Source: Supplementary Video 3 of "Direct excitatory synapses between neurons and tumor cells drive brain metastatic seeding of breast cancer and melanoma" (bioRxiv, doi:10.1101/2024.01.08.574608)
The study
The authors ask whether neurons communicate with breast cancer and melanoma cells that have settled in the brain, using live imaging in mice, electrophysiology, electron microscopy, gene expression and drug or genetic perturbation.

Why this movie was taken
It compares the same tumour region in one mouse under two conditions, first awake (head fixed, able to move in a floating cage), then under ketamine/xylazine, an anaesthesia used here to lower neuronal activity. Human A2058 melanoma cells were injected into the mouse cortex and imaged by two-photon microscopy through a cranial window, 14 to 20 days later. The tumour cells carry GCaMP6s (calcium sensor, brighter when calcium rises) and tdTomato (cell body marker). The frames appear to show one intensity channel in false colour, dark purple (low) to yellow (high), presumably GCaMP6s. A title card comes first, then the two recordings one after the other in a single panel. Laser power could be adjusted between conditions, so overall brightness may not be comparable. Methods give 2.52 s per frame; the printed clock is probably min:s and may restart. Scale bar 50 µm.

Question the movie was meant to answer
Does calcium activity in the tumour cells differ between the awake and the anaesthetised state, and if so, how?

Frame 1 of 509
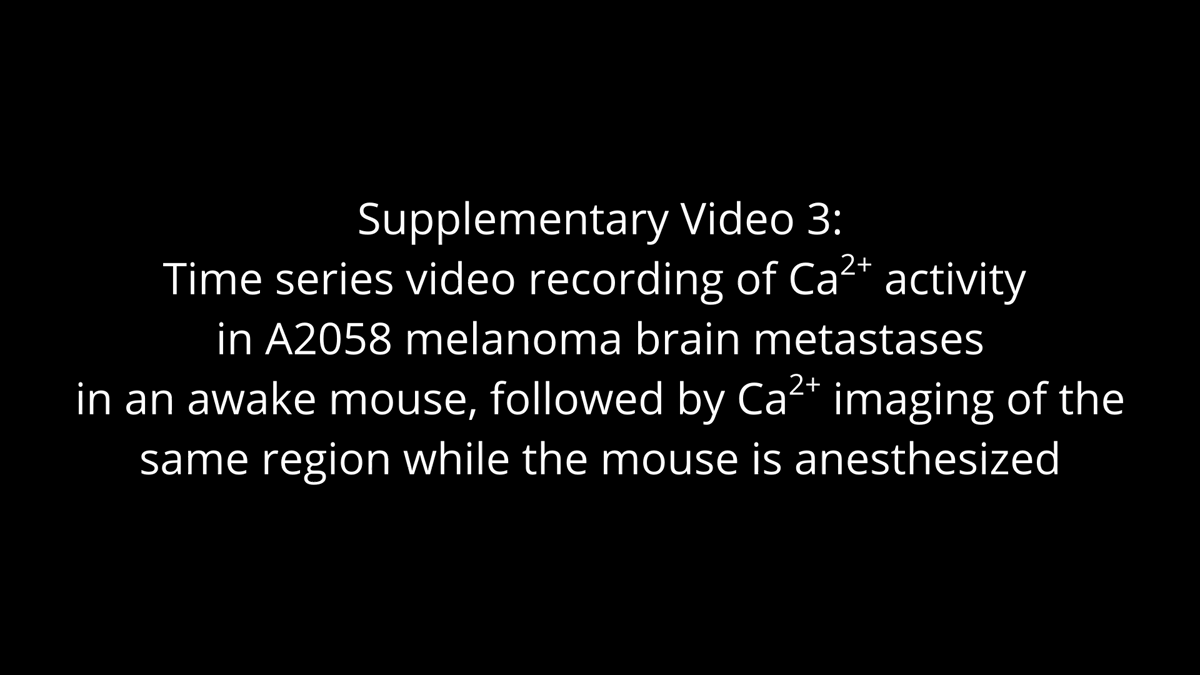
The system is a colony of human A2058 melanoma cells growing in the cortex of a living mouse, among neurons, astrocytes, microglia and blood vessels. Each tumour cell carries GCaMP6s, which brightens when calcium binds its calmodulin domain, so brief rises in cytosolic calcium appear as flashes lasting seconds. Such rises can come from entry through membrane channels or glutamate receptors, or from release out of the endoplasmic reticulum after G-protein-coupled receptors generate IP3. In gliomas, neurons are known to drive some of these signals through synapses and released transmitter; whether metastatic melanoma cells listen in the same way is what the study asks.

The experiment compares the same region awake and then under ketamine/xylazine. Ketamine blocks NMDA receptors and xylazine activates alpha-2 adrenergic receptors, which reduces noradrenaline release. If cortical activity feeds the tumour, calcium events should become rarer, smaller or less widespread. A drop would not by itself prove synaptic input, because the drugs could also act on tumour cells directly, or through astrocytes and blood flow.

No cells are visible yet: this frame is a title card confirming the order, awake first. The tumour's baseline activity is therefore still unknown.

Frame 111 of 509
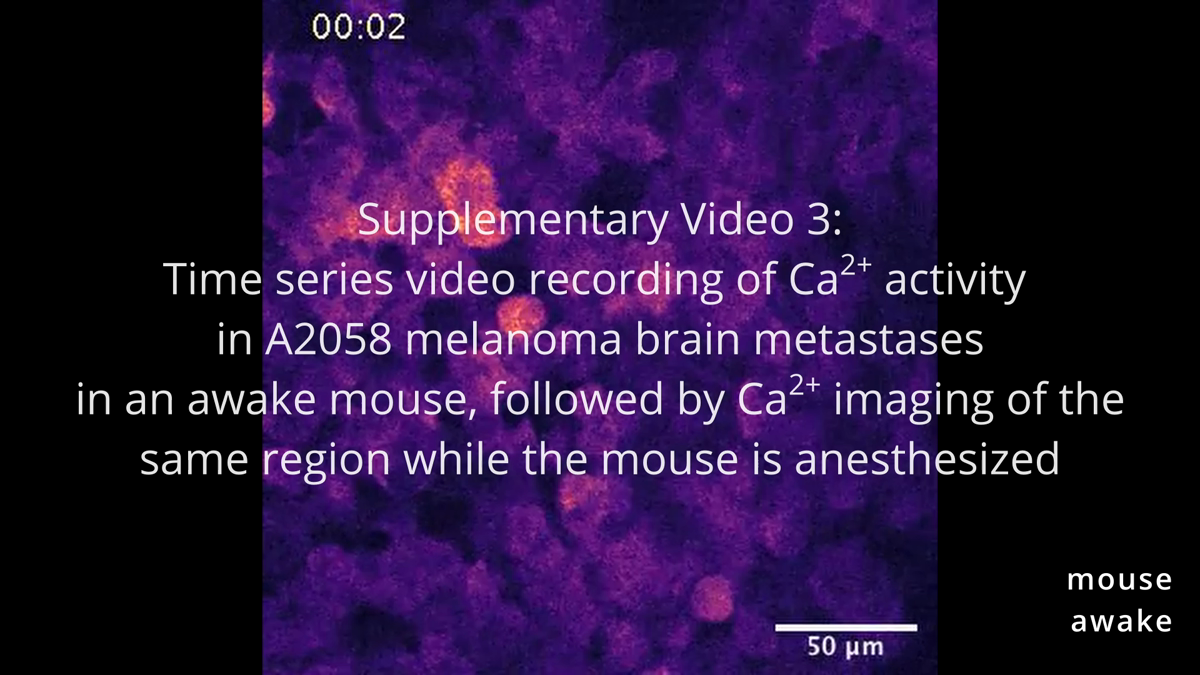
In the awake mouse, the melanoma cells form a densely packed colony in which GCaMP6s signal is uneven: most cells sit at a low, similar level, while a handful scattered among them are clearly brighter. The brightest, an elongated cell roughly 20 by 30 µm, has a dimmer centre, probably because the sensor is largely kept out of the nucleus, so the signal reports mainly cytosolic calcium. Several cells beside it are moderately bright, whereas a rounded cell far from this cluster is bright among dim neighbours.

This pattern would fit cells receiving separate inputs or firing from their own stores, with perhaps some local spread in the cluster. But at 2 s into the recording there is no time course yet: a bright cell could be mid-transient, hold chronically high calcium, or simply express more sensor. Only a rise and fall in the same cell would settle that. The dark gaps are probably vessels or unlabelled host tissue.

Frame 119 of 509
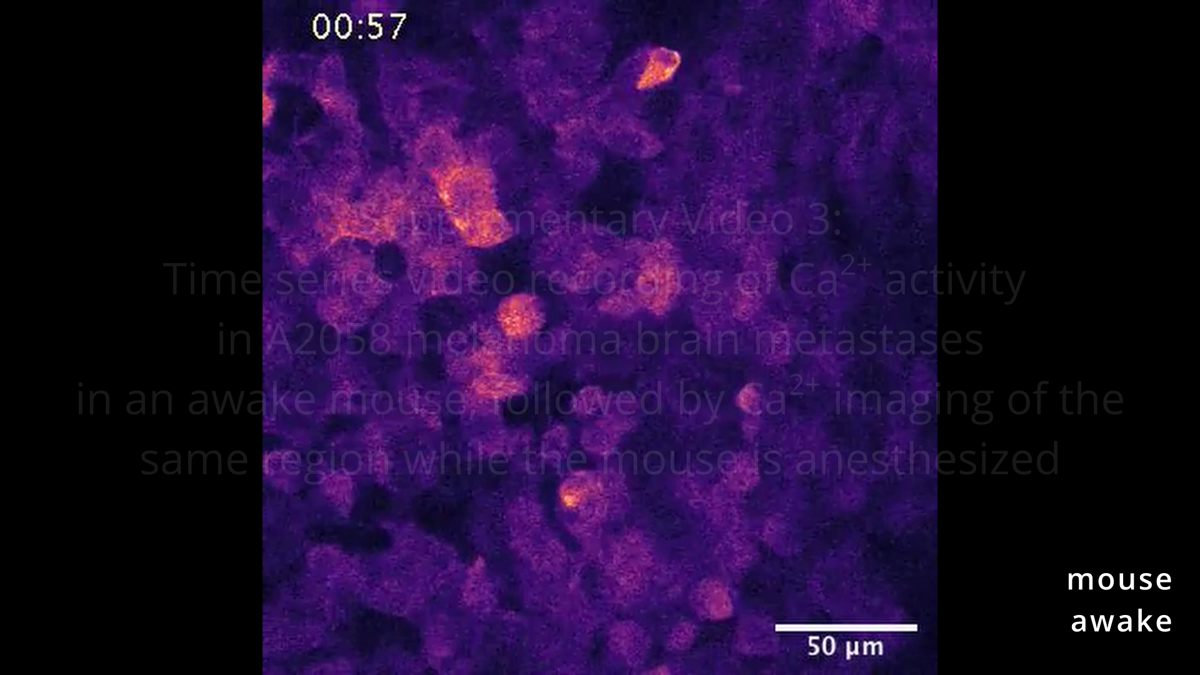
One melanoma cell, in a region that was quiet at the start, has probably begun a calcium rise. It was dim at 2 s, moderately bright at one end by 50 s, and by 57 s its GCaMP6s signal rivals the brightest cells while its immediate neighbours stay dim. A steep rise confined to one cell fits local channel entry or store release better than a wave passing through the colony, but its trigger, neuronal or intrinsic, cannot be read from this. The outlines of this cell and others also changed in the last frame and dark holes appeared, so a small focal shift in the moving mouse may contribute; a later fall would strengthen the case.

By contrast, the elongated cell and the rounded cell near it stayed bright for nearly a minute. That argues against a single brief transient, and favours sustained calcium, repeated events or high sensor expression.

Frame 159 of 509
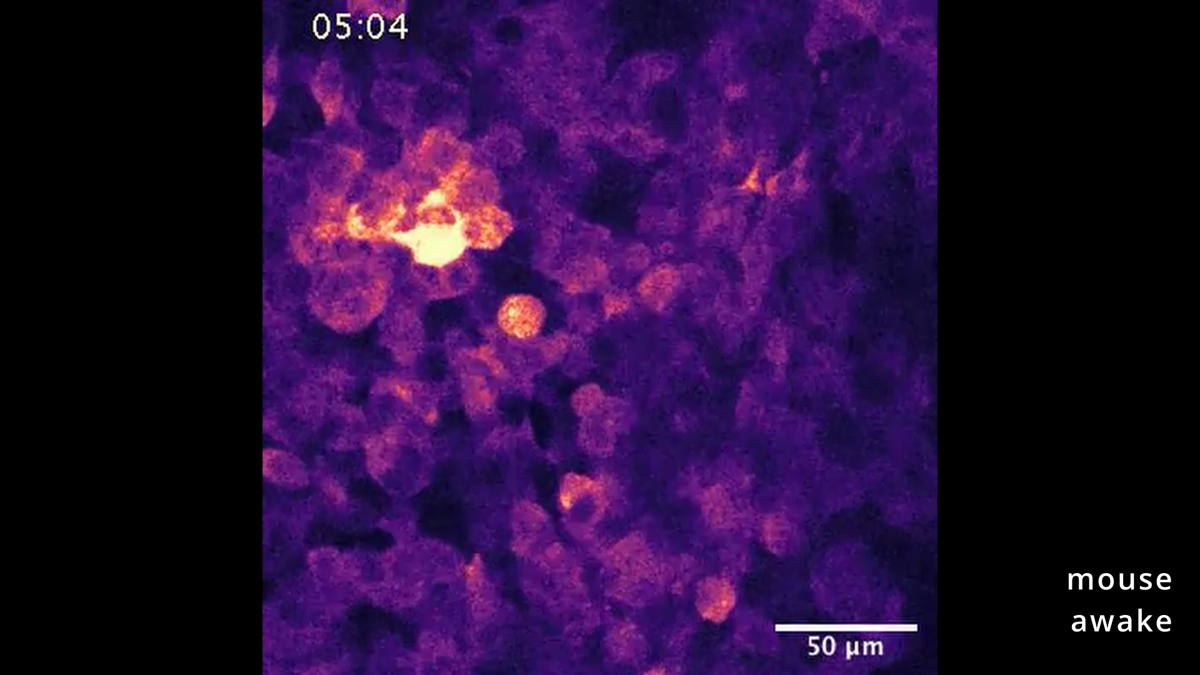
The awake tumour's melanoma cells fire separate calcium transients, one of them more than once. The quiet-region cell that flared at 57 s was almost back to its starting level by 1:20, in the same outline, which supports a true transient. It rose again from 3:51 and peaked at 4:42, so it is either driven repeatedly or refills and empties its own stores over minutes. A second cell, low in the colony, was lit at 2:13 and dim at 2:21, when a small cell under the upper cluster lit for some 10 s.

The largest event begins at 4:54 as a saturated, lens-shaped patch about 16 by 8 µm, where nothing stood out at 4:49. By 5:02 to 5:04 GCaMP6s is saturated across a profile about 24 µm long, and thin processes wedged between neighbours are lit. Adjoining cells keep their outlines, so a focal shift is an unlikely cause. So strong a rise probably combines store release with membrane entry.

At 5:02 a branched profile some 115 µm away lit too. A shared input could do this, but one coincidence may be chance. Most cells stay dim, so no colony-wide wave is evident. The "elongated cell" now looks more like two abutting cells.

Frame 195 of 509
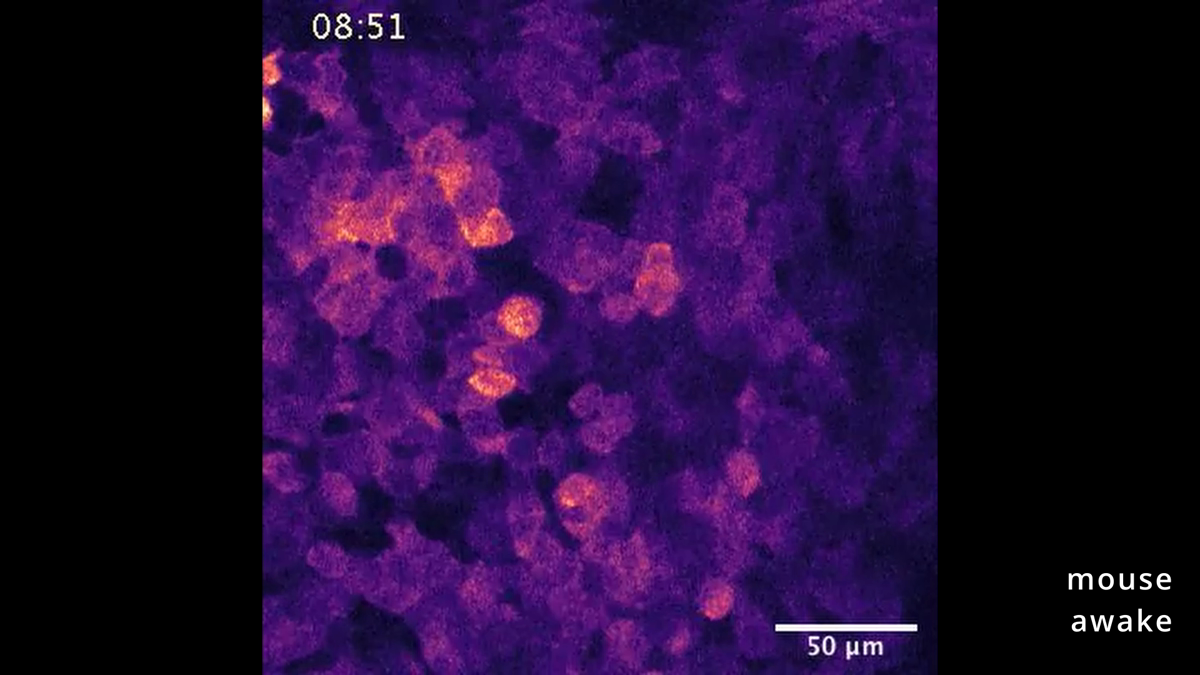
The melanoma cell that saturated its GCaMP6s cleared its calcium within about 40 s of onset. Its bright area was already shrinking at 5:09, was back to a small patch by 5:17 and close to the level of the surrounding cluster by 5:30, with neighbouring outlines unchanged. Pumps returning calcium to the endoplasmic reticulum and exporting it across the membrane probably ended it. The distant branched profile that lit with it had faded by 5:17, and no wave moved outward through the cells between them. Another branched profile flashed for about 10 s at 5:50.

The quiet-region cell then fired for a third time. It rose at 7:21, dipped at 8:01, peaked again at 8:13 and was dim by 8:26. Three episodes within eight minutes, each a few minutes apart, fit a cell that cycles its own stores or keeps receiving input, and make it more active than its neighbours. Profiles at the edge of the field brightened from 8:21.

A lens-shaped profile below the rounded cell appeared abruptly at 6:43, but several other cell outlines changed in that same frame, so a focal jump could have brought it in. The rounded cell remains persistently bright.

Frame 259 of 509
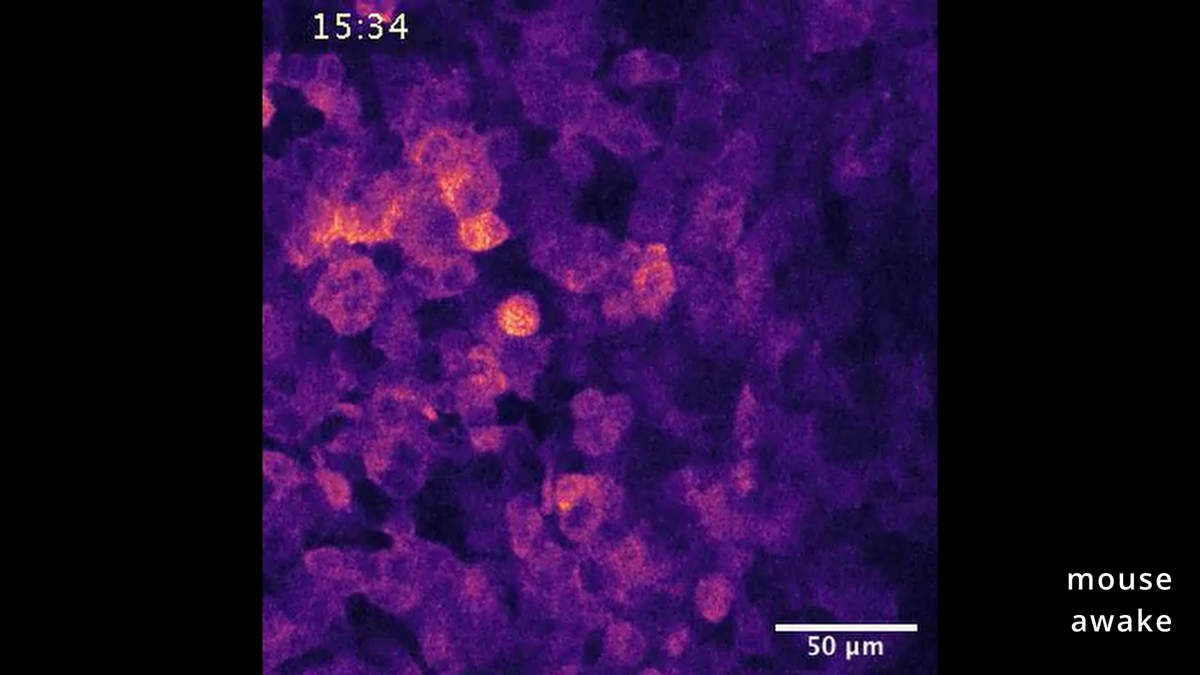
The awake melanoma colony is still firing strongly, one cell or small group at a time. A small cell with a short process, dim at 11:30, saturated its GCaMP6s at 11:35 to 11:43. It had lost about half its rise by 12:18 and was only moderately bright at 14:24, a slower recovery than the 5:04 burst, perhaps through prolonged entry or slow pumping. Two other sites joined it: a spot about 7 µm long between cells of the upper cluster, some 120 µm away, lit from 11:43 to 12:23, and a process beyond the cluster flared at 11:55 to 12:00. Three onsets within about 20 s could reflect a shared input, although cells between them stayed unchanged and chance cannot be excluded.

Activity then moved again. Another small spot in the upper cluster, probably a process or cell edge where calcium can stay local, peaked at 14:01. At 14:16 two or three adjoining cells at the colony's dim far side lit together and had largely recovered by 14:21. Their shared timing fits a common trigger or local coupling.

The bright cell below the rounded one was gone by 10:04, but differently shaped profiles replaced it, so focal drift is likely. The rounded cell has stayed bright for over 15 minutes, so high sensor expression or chronically raised calcium still fits best.

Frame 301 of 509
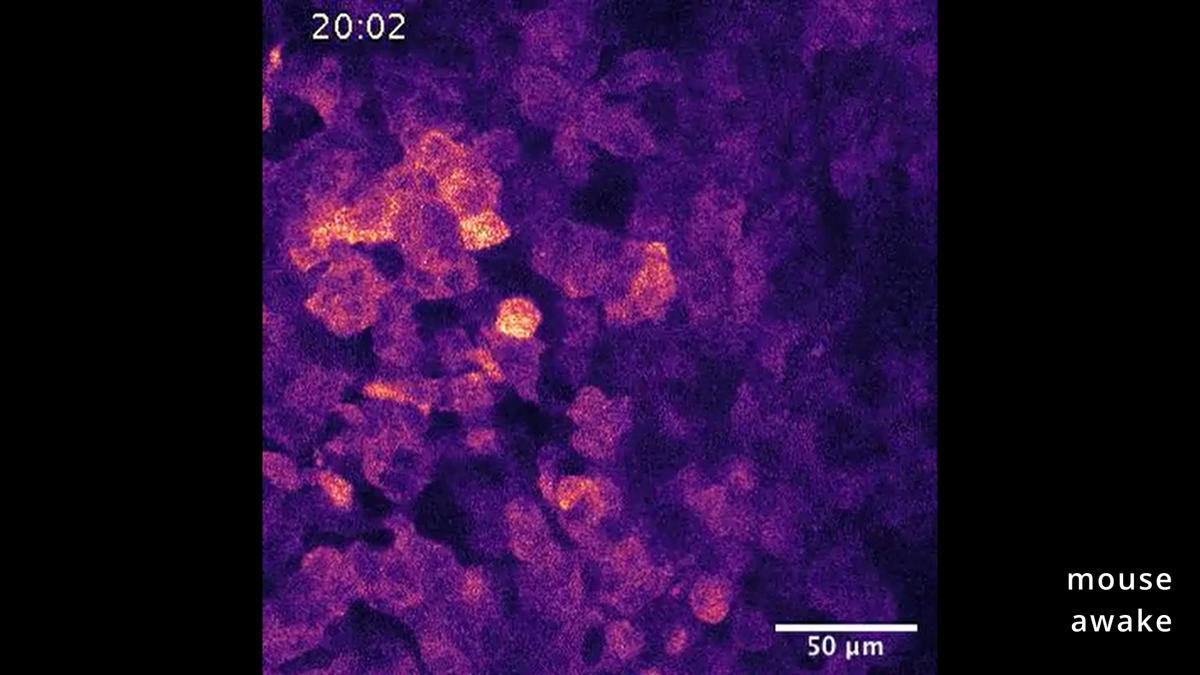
The awake melanoma colony produces two more brief events around 16:35 to 17:00 and then falls quiet. From 16:20 to 16:35 the tissue is displaced, as expected if the mouse moved: the rounded cell loses its round outline and merges with brighter cytoplasm below it, and both look normal again at 16:50. The brightening under the rounded cell is therefore not evidence of firing.

At 16:35 a profile at the colony's edge, with thin arms around the adjoining large cell, saturated its GCaMP6s. It was absent at 16:30, when the tissue was already displaced, and gone at 16:50, so a strong transient lasting under 20 s is the likelier reading, although a further shift of the plane could contribute. At 16:50 to 16:53 a tip about 7 µm long beside a rounded cell low in the colony lit and was fading at 17:00, fitting a local rise in a process. Tissue motion may accompany arousal, which could drive tumour cells through neurons or noradrenaline, but this is a guess.

No clear transient follows up to 20:02. A slender profile that gradually lit along its length and stayed bright probably drifted into focus. The image also became grainier, so small brightness gains elsewhere should not be read as rising calcium.

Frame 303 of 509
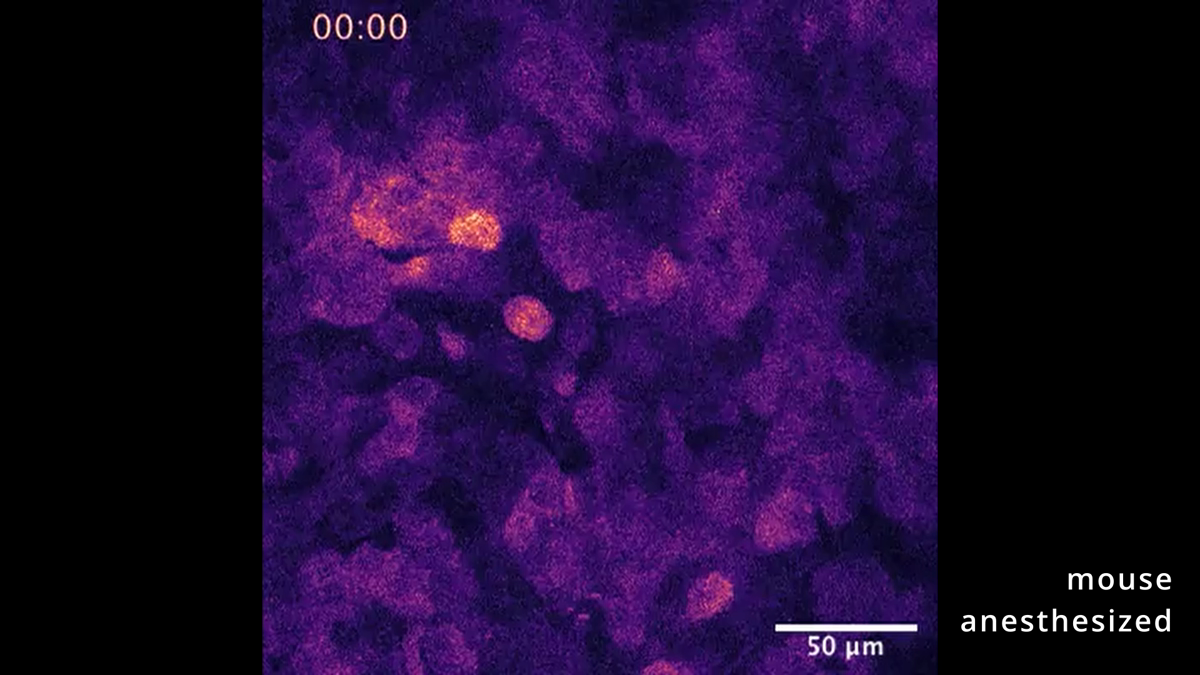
The same melanoma colony is now under ketamine/xylazine, but this opening moment shows standing calcium levels, not firing. Fewer cells are bright than at the end of the awake recording: the upper cluster and the cell to its right have dimmed, and the slender profile at the lower left is gone. Lower resting calcium with less neuronal drive could contribute. However, the rounded cell, which held its level for 20 minutes awake, is dimmer too, and many neighbours have different, softer outlines. A changed focal plane or laser power therefore probably explains much of the drop.

The rounded cell, a bright cell at the edge of the upper cluster and a smaller cell low in the colony seem to persist at similar positions. If these are the same cells, their brightness does not depend on the awake state, strengthening the case for high sensor expression or chronically raised calcium. The real test is how often transients recur from here; even one as strong as the 5:04 burst would argue only against complete silencing.

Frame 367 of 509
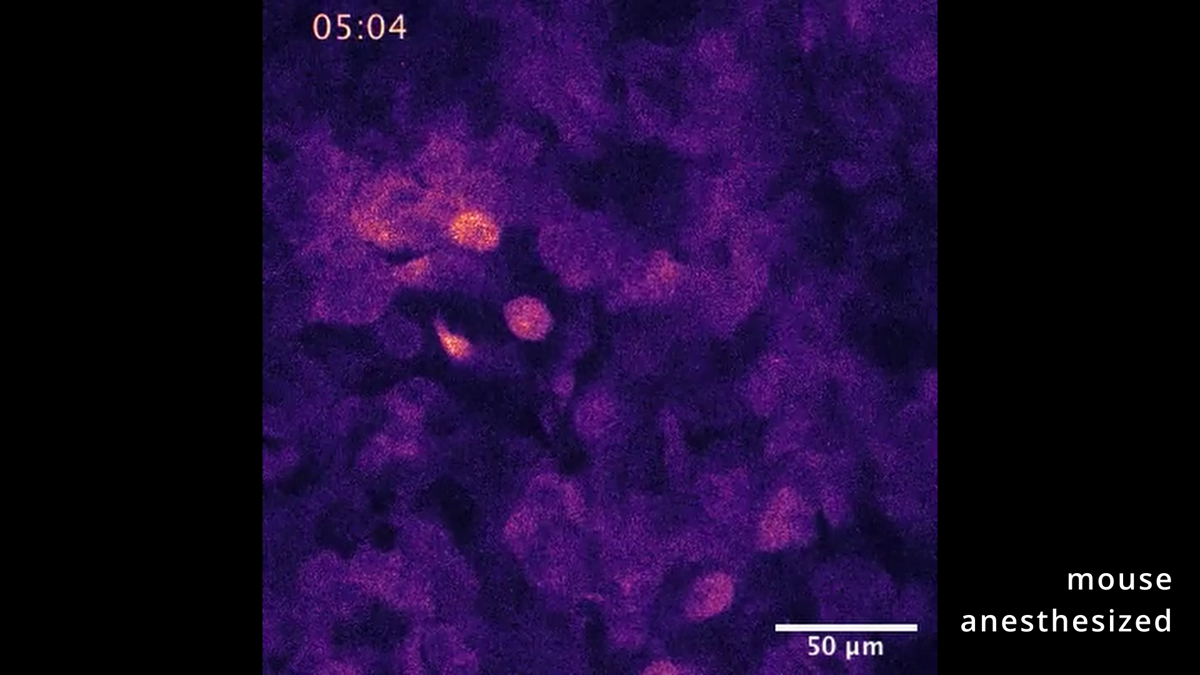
Under ketamine/xylazine, one melanoma cell still fires a strong calcium transient while most of the colony stays silent. A small tapered cell beside the rounded one, dim at 3:11, rose at 3:21, held its GCaMP6s near saturation from 3:24 to 4:01 and had lost half its rise by 4:44. It was still raised at 5:04. The decline is smooth, so a second event is unlikely; prolonged entry or slow clearance fits better.

A second cell fired during this plateau. A tapered profile about 20 µm long became visible at 3:31 to 3:36 inside one of the dark gaps, some 85 µm away, and vanished by 3:46. The tissue did not move, so this is probably a brief transient in a cell whose resting calcium or sensor level is too low to see. That dark gap is therefore not empty. The cells between the two showed no spreading wave.

The machinery for a large rise thus survives anaesthesia. Store release from within the cell, residual neuronal input or local stress could each be the trigger. Events could still be rarer than in the awake colony, which had six or more in its first five minutes. The upper cluster dims gradually, through falling calcium or bleaching, whereas the rounded cell falls by less than a tenth.

